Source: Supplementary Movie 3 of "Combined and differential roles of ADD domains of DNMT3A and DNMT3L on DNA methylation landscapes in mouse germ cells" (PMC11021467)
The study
DNMT3A and its cofactor DNMT3L deposit DNA methylation in germ cells. Each has an ADD domain that binds histone H3 unmethylated at lysine 4. The authors made mice with amino acid substitutions that weaken this binding in DNMT3A, DNMT3L or both, and examined their oocytes, sperm and fertility.

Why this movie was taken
It is one of four movies of spermatozoa, one per genotype (wild type, each single mutant, double mutant), used to compare the state of the sperm. This one shows sperm from a male homozygous for the DNMT3A ADD mutation (D525A and D527A) with normal DNMT3L. The sperm come from the epididymis. No stain or fluorescent marker is mentioned; the picture looks like plain transmitted light in a single panel. Magnification, scale, frame interval and playback speed are not given, and no clock or scale bar is visible in the first and last frames.

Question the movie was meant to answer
Do the spermatozoa of this genotype move, how many of them, and in what manner?

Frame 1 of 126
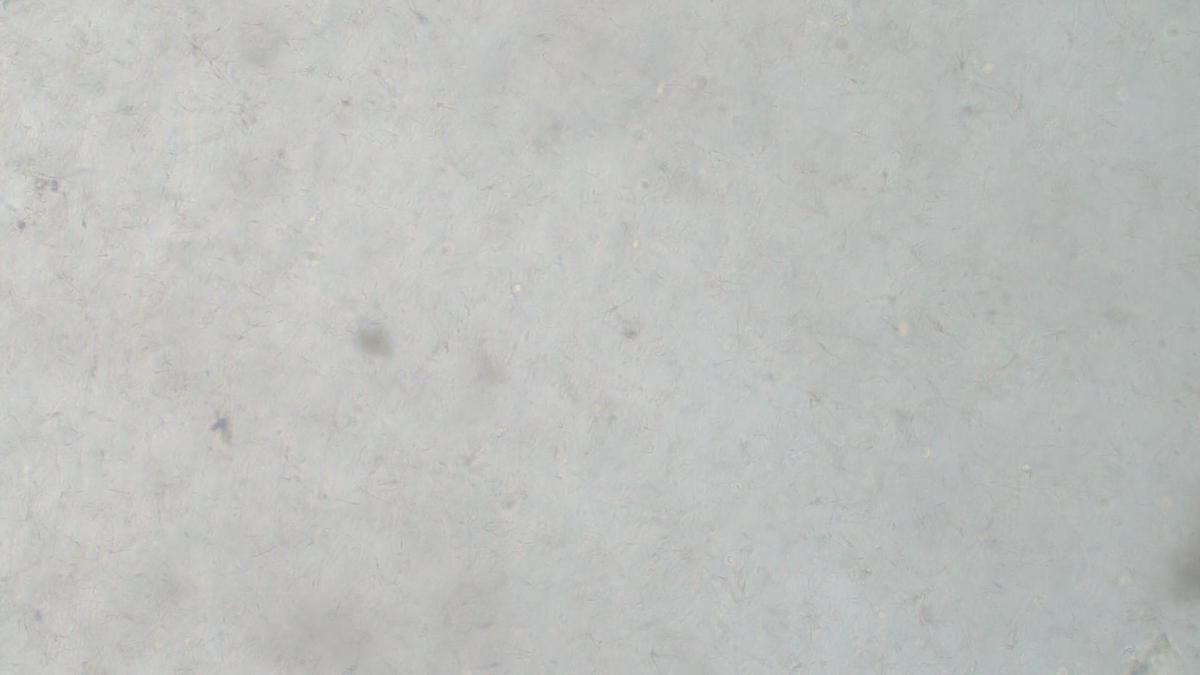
These are epididymal sperm from a male whose DNMT3A carries a weakened ADD domain, and they are abundant: thin, short profiles lie throughout the fluid, mostly single and pointing in all directions, with a few darker clumps, some already fringed by short filaments. The blurred bodies are probably aggregates or debris at another depth, and the small round specks could be shed droplets or other cells.

A mouse sperm has a hooked head with compacted DNA, a midpiece packed with mitochondria, and a long flagellum bent by dynein sliding its microtubule doublets. Sperm acquire the capacity to swim in the epididymis, and in other work bicarbonate then raises cAMP through soluble adenylyl cyclase to activate beating (PMC10335746).

The mutation would act much earlier, when DNMT3A and DNMT3L methylate the genome, including paternal imprints, in fetal prospermatogonia; young retrotransposon promoters rely on DNMT3C with DNMT3L (PMC12420836). Normally the ADD domain blocks the catalytic domain until it binds H3 unmethylated at lysine 4. The D525 and D527 changes were designed to remove that block while weakening histone binding, so the enzyme should be active but poorly anchored (PMC10393158). Loss of DNMT3L causes meiotic failure, so this many sperm fits a mutant enzyme that leaves enough function to complete meiosis.

Motility therefore tests the finished product. A still image cannot show who is swimming, and heads and flagella are too poorly resolved here to judge their shape.

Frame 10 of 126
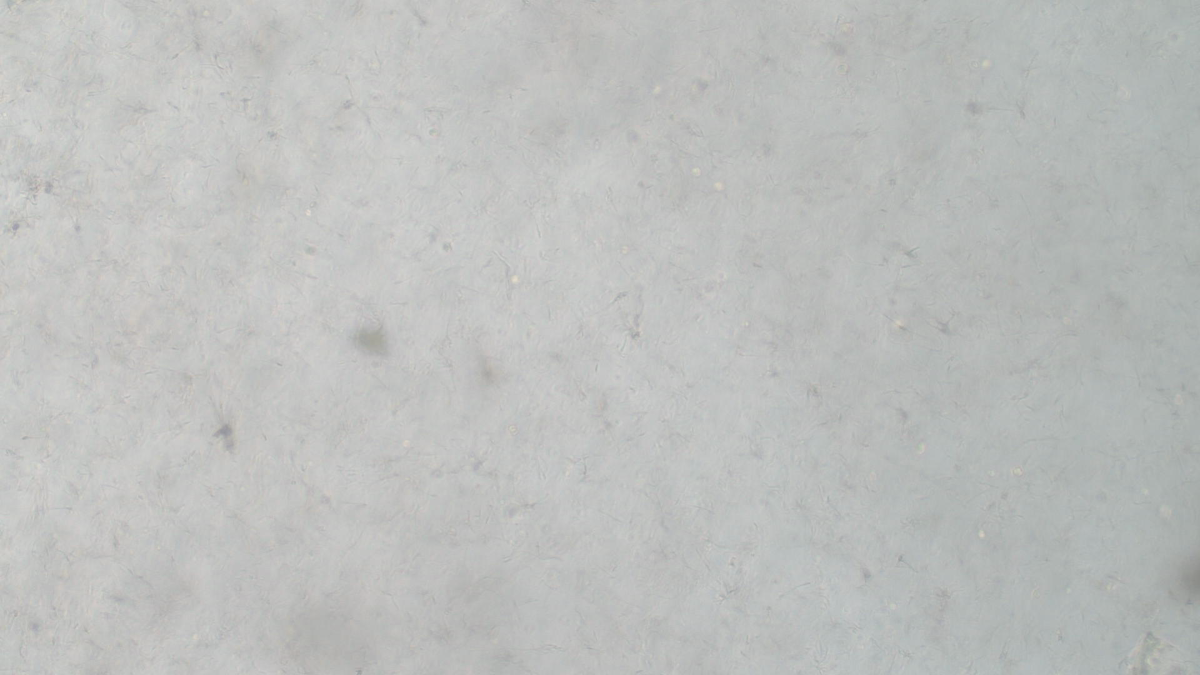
Many of these sperm are moving under their own power. The thin profiles rearrange across the whole field within nine frames, and most can hardly be matched even a few frames later. Large blurred bodies stay in place and the small round specks shift by only about their own width, so bulk flow cannot account for the change, although compression of such faint cells may add some false flicker.

Self-propulsion at this speed requires dyneins that are burning ATP and a coordinated axoneme, so the DNMT3A ADD mutation has left that machinery working in many cells. Not every cell shares in it: one straight, thin profile with a darker end, to the right of and below the dark clump left of centre, keeps its shape and heading throughout, as an immotile sperm carried only by drift would.

The dark clump itself creeps downward, while fine filaments fan out from it differently from frame to frame. They are probably flagella of sperm stuck to it, beating without making headway. Smaller knots with forking filaments, one near the centre of the field and one to the clump's right, look like the same arrangement.

Individual paths are too hard to follow to separate forward swimming from beating in place, or to give a motile fraction.

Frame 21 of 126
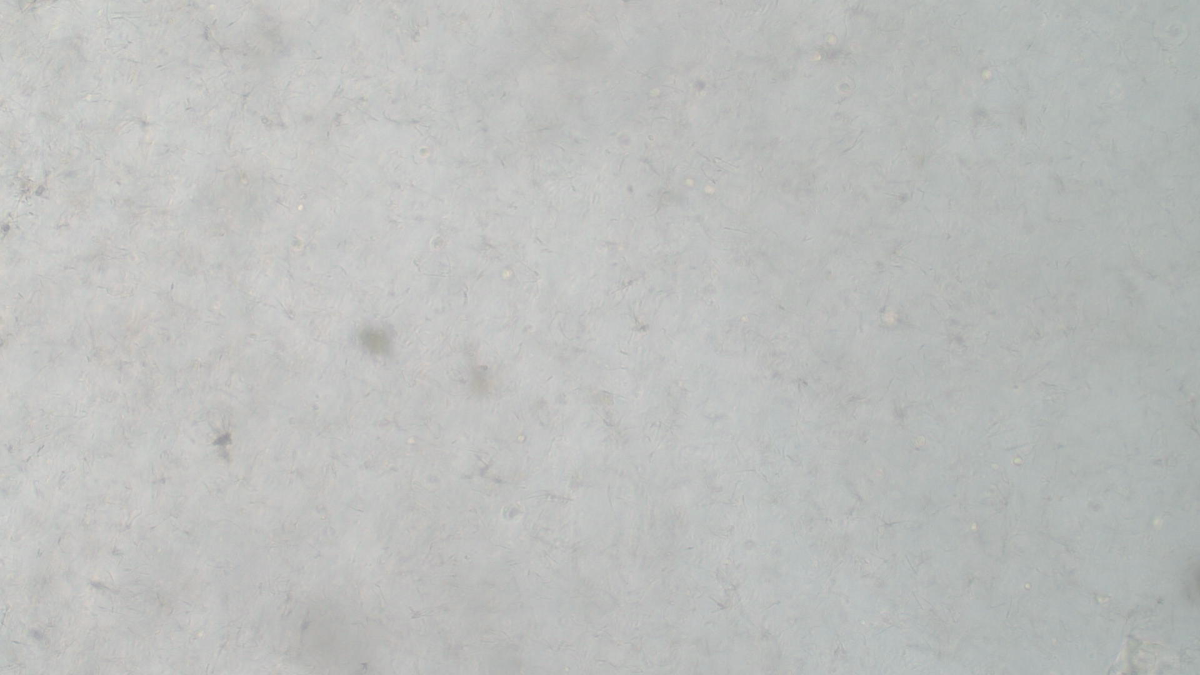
The sperm keep moving, so flagellar beating here is sustained rather than a brief burst. Most thin profiles throughout the fluid have again changed position or orientation. Round specks near one another at the left edge drift together to the left, but specks elsewhere go other ways; all of them move only about their own width, and the sperm's rearrangement exceeds it. Sustained beating requires continuous ATP supply to the dyneins; in other work, epididymal mouse sperm depend on glucose and use both glycolysis and mitochondrial respiration (PMC10335746). The mutant male's sperm evidently maintain that supply, at least over this interval.

At the dark clump, the fan of filaments changes from a narrow upward tuft to a wider spread, while its body slides down by about a third of its own size. This supports the idea of attached, beating sperm, whose thrusts probably oppose one another, leaving the mass to drift.

The straight, stiff profile to the clump's right still keeps its form and heading, so at least one sperm is probably immotile. Cells cannot be tracked well enough to tell progressive swimming from beating in place, or to count the immotile ones.

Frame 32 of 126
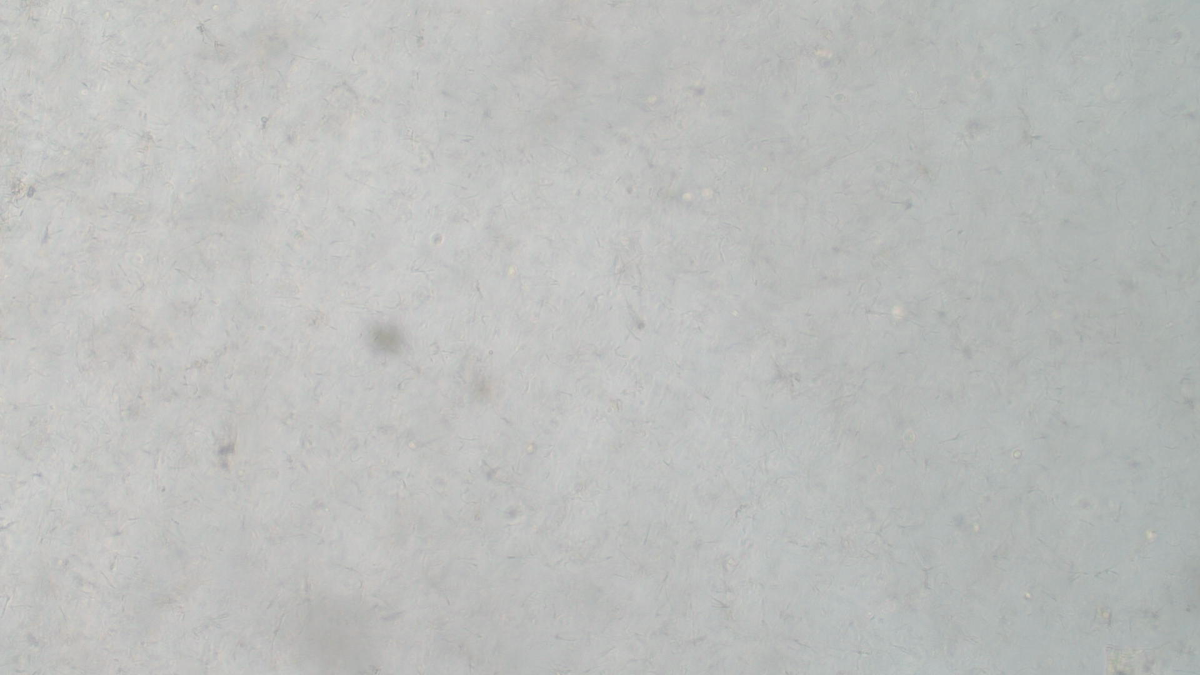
The sperm are still beating, and they are probably also stirring the fluid around them. The thin profiles are rearranged again throughout the field, while round specks move only a little and in no common direction: neighbours tend to move alike, but those more than a few sperm lengths apart are unrelated. One uniform current would not do this. At the sperm's scale viscosity dominates, so each flagellar stroke drags nearby fluid, and many beating cells together can jostle particles in such small patches. Flow that varies with depth could also contribute.

The tethered clump supports this picture of active force. Its spread of filaments draws into a narrower upright tuft, and its body changes outline and continues to slip downward, as if attached flagella were turning it without sustained propulsion. Some filaments may simply have left focus. The stiff profile to its right is still there, nearly unchanged, so the beating is not universal.

There is no visible decline in activity, but single-cell paths remain unresolved, so progressive swimming and the motile fraction cannot be judged.

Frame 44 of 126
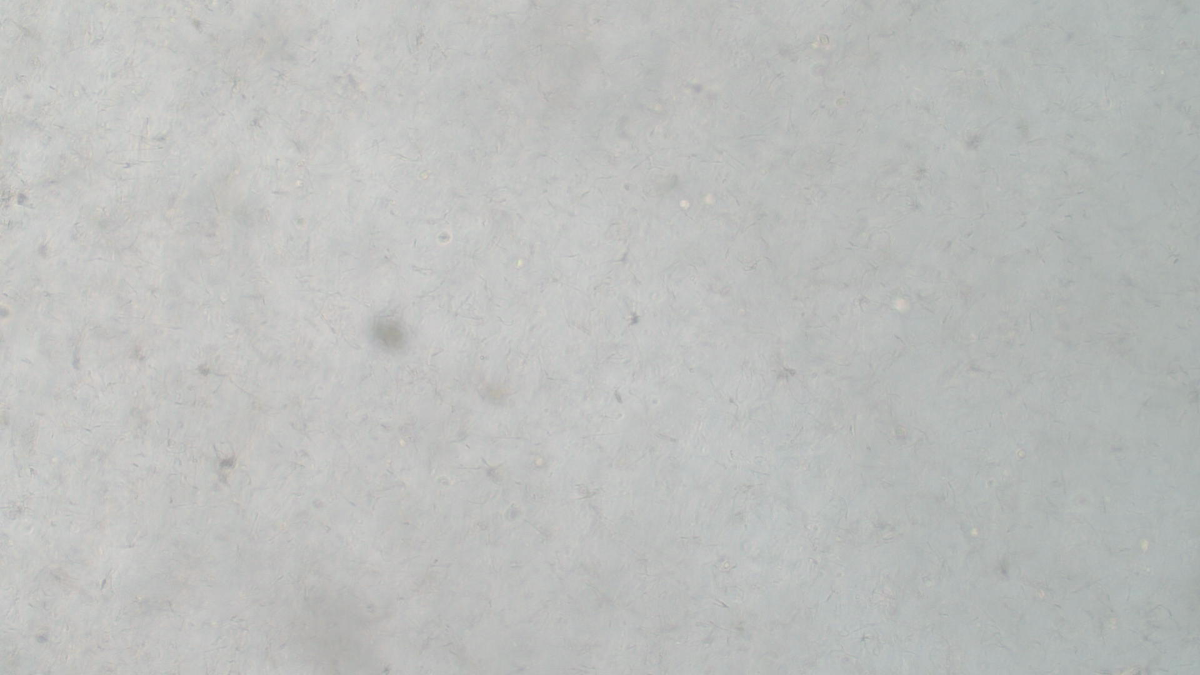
The sperm keep beating with no visible slowdown, and some appear to be held in small groups rather than swimming free. Above the tethered clump, a small dark centre with filaments becomes distinct midway through the interval and then stays nearly in place while its filaments spread sideways and draw in again. Near the centre of the field a starlike group also barely moves, and farther right two small filament-bearing knots lie close together and edge nearer to each other. These are probably sperm stuck at their heads with flagella free. Their beating shows working axonemes but yields little net travel, so overall activity would overstate progressive swimming.

The tethered clump goes on slipping downward at its earlier pace, while the large blurred body edges slightly up. Round specks again move about their own width in directions that differ from place to place, as patchy stirring by many beating sperm would produce; flow differing with depth remains possible. Single thin profiles still rearrange more than this drift, but their individual paths remain unresolved.

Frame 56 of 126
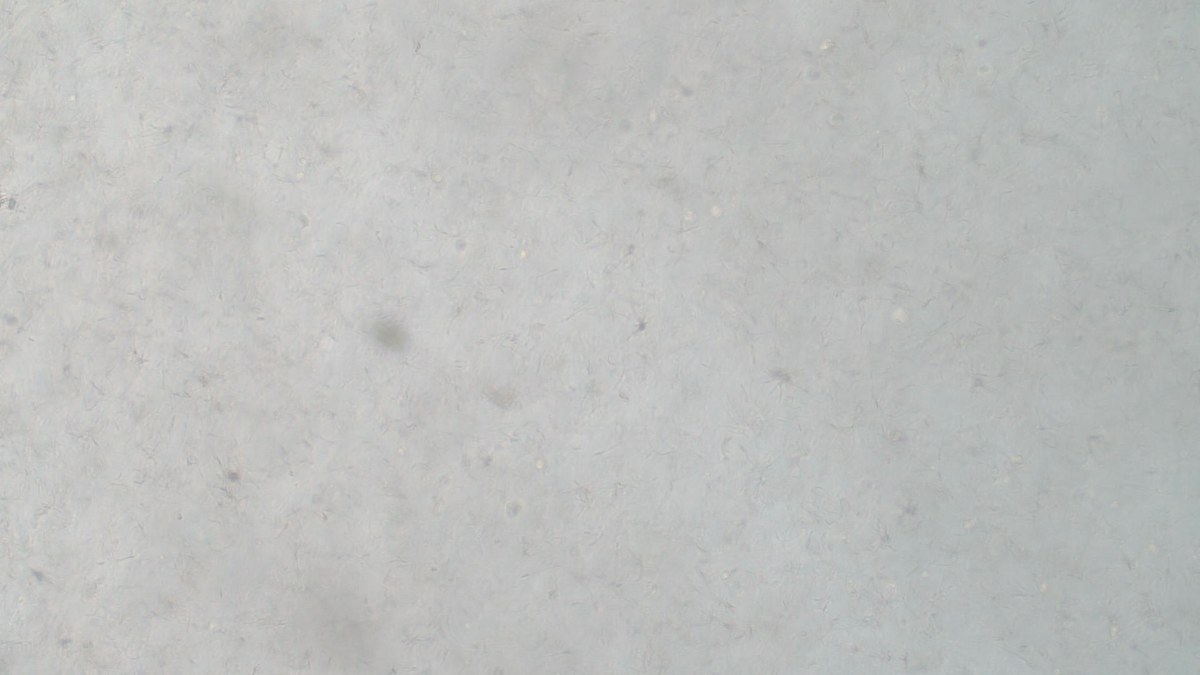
The free sperm are still beating at about the same level: thin profiles rearrange throughout the fluid, too fast to follow, while passive bodies creep. Their axonemes and ATP supply therefore remain working almost halfway through the movie.

The tethered clump keeps sliding down at the pace it has had from the start, now with a rightward component. Its filaments spread, become sparse, reappear and are sparse again, without a matching change in speed. Its movement is therefore probably drift, with flagella beating in different directions and largely cancelling their thrust; turning or defocus could also hide filaments.

Farther right, the two neighbouring knots come to look like one dark centre with filaments radiating on all sides. Groups of attached sperm may have joined, though one could simply lie above the other. The starlike group nearer the centre shifts only slightly, and the small one above the clump fades, probably from focus or reorientation, which does not show that its sperm stopped.

Round specks still wander with no common direction, which fits local stirring. Progressive swimming and the motile fraction are still unresolved.

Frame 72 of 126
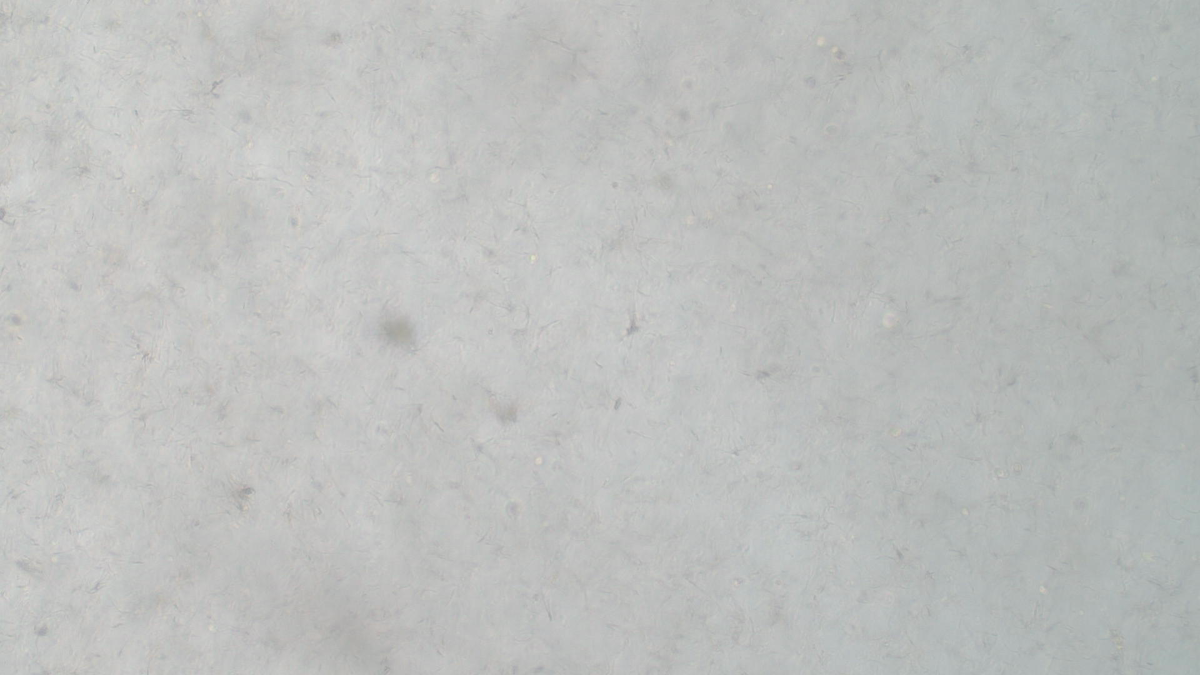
The sperm are still beating past the movie's midpoint, and nothing visible suggests they are tiring: the thin profiles rearrange as fast as before while the larger bodies only creep.

More cells prove to be held in place. Up and left of the tethered clump, a small group comes into focus with branching filaments that fork, fan and draw in around a centre that hardly moves, probably flagella beating from sperm joined at their heads. A slender profile beside it also stays near one spot through much of the interval, perhaps a sperm beating weakly or not at all.

The rayed group well to the right of centre shows at least eight filaments at once, then draws out lengthwise as two centres become discernible again. This suggests two clusters loosely joined or overlapping in depth.

The tethered clump continues down and right while its body lengthens and its tuft reshapes. The rayed group and the starlike group nearer the centre, both previously almost still, now drift left, as the large blurred body edges right. Local flow differing with place or depth explains this more simply than self-propulsion. The mutant sperm's beating is clear, but their forward progress and motile fraction are not.

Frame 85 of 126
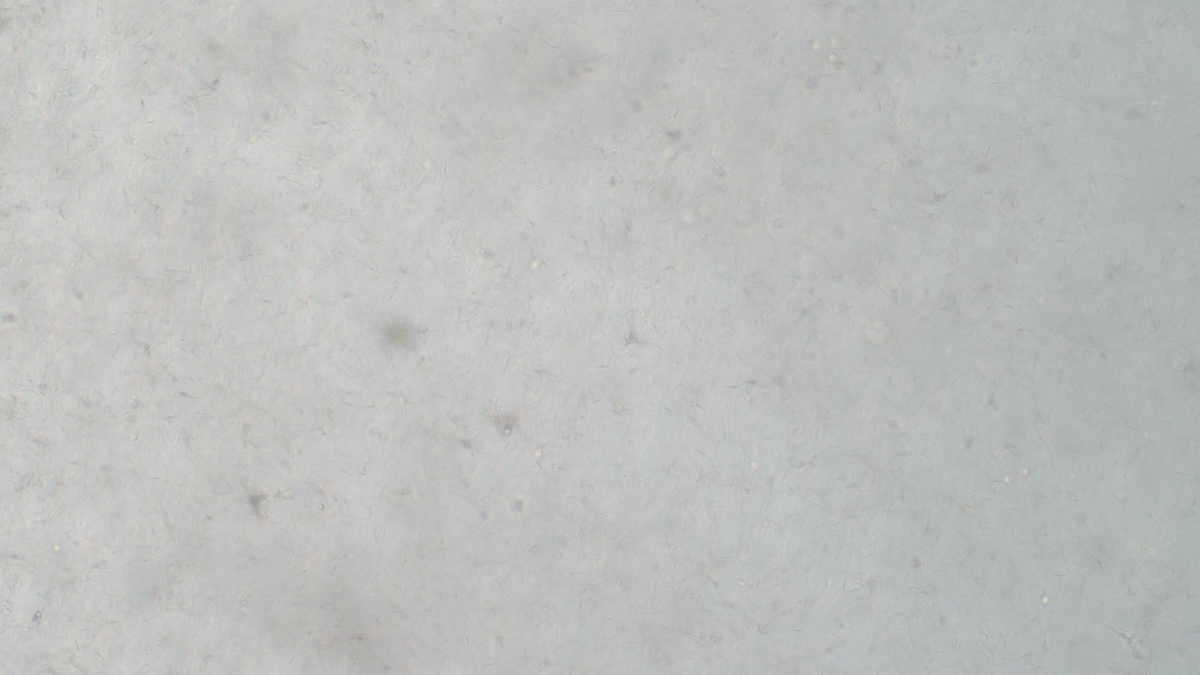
The sperm keep beating at much the same rate about two-thirds of the way through the movie: the free profiles still rearrange faster than they can be followed, so neither the axonemes nor their ATP supply shows signs of failing.

The attached sperm are active too. At the tethered clump, filaments that lie mostly to one side spread, draw in, then radiate in several directions, and the starlike group right of centre changes from an upright tuft to a three-pronged form. Flagella pointing in different directions would push against one another, so this beating probably gives little net thrust.

Both groups shift slightly downward, as does a compact dark body between them, while the large blurred body stays almost still and a round speck on the left creeps up and right. Shared motion of separate groups fits local flow better than swimming. The small branching group thins to one or two filaments, probably through defocus or reorientation. Progressive swimming and the motile fraction remain unresolved.

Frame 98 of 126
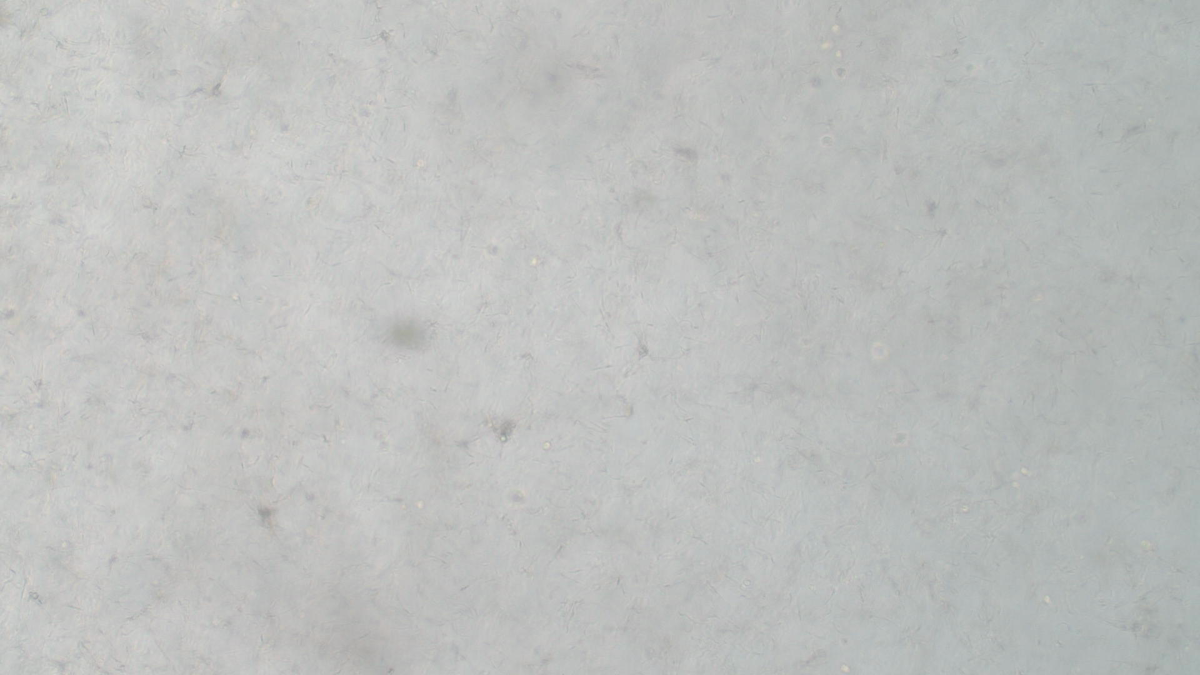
The free sperm are still beating with no visible slowdown: thin profiles continue to rearrange between sampled frames, so their axonemes remain powered more than three-quarters of the way through the movie.

More sperm appear to be held in place. Thin filaments at the right edge of the large blurred body change shape but stay beside it throughout, whereas free profiles are soon lost. They are probably flagella of sperm stuck to or trapped near it, though they look sharper than the body and may lie at another depth. Above the tethered clump, a small dark centre with filaments becomes distinct midway and then barely moves.

The tethered clump and the starlike group both drift down and right, and a compact body higher up does the same, while their filaments reshape independently. That again favours local flow over thrust. The starlike group's three prongs become a more compact form, probably through beating or turning. Progressive swimming and the motile fraction remain unresolved.

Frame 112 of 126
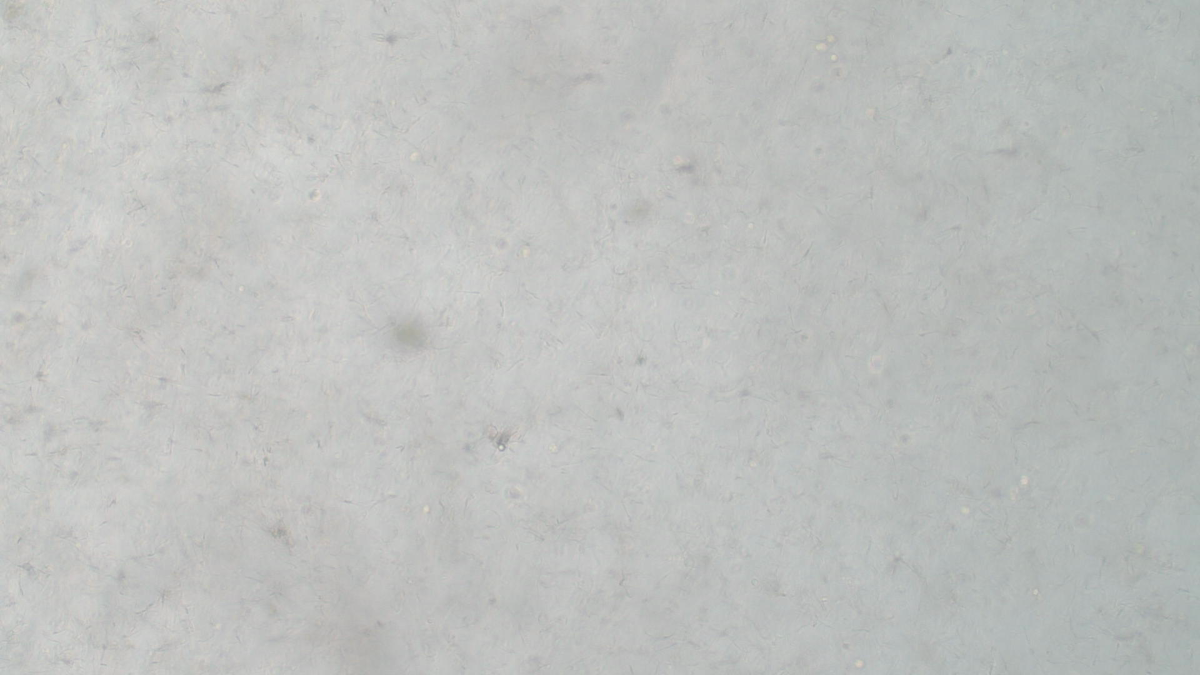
The free sperm continue to beat near the end of the movie: thin profiles across the fluid still change position and direction between sampled frames, with no sign that their dyneins are losing ATP.

Sperm in the tethered clump are active as well. Their filaments open from a tuft into a rayed star, then gather along one side of a stretched body that ends fainter, probably because it is turning or leaving focus. Throughout, the clump slides down and right at a fairly even pace, so the reshaping does not appear to drive its travel.

The small filament-bearing knot at the right edge of the large blurred body moves away from it while that body hardly shifts. It is therefore probably a separate group of sperm passing at another depth, rather than cells stuck to the body. The compact body between the clump and the starlike group is sharper and shows short filaments fanning from it, so it probably carries attached sperm too. Progressive swimming and the motile fraction remain unresolved.

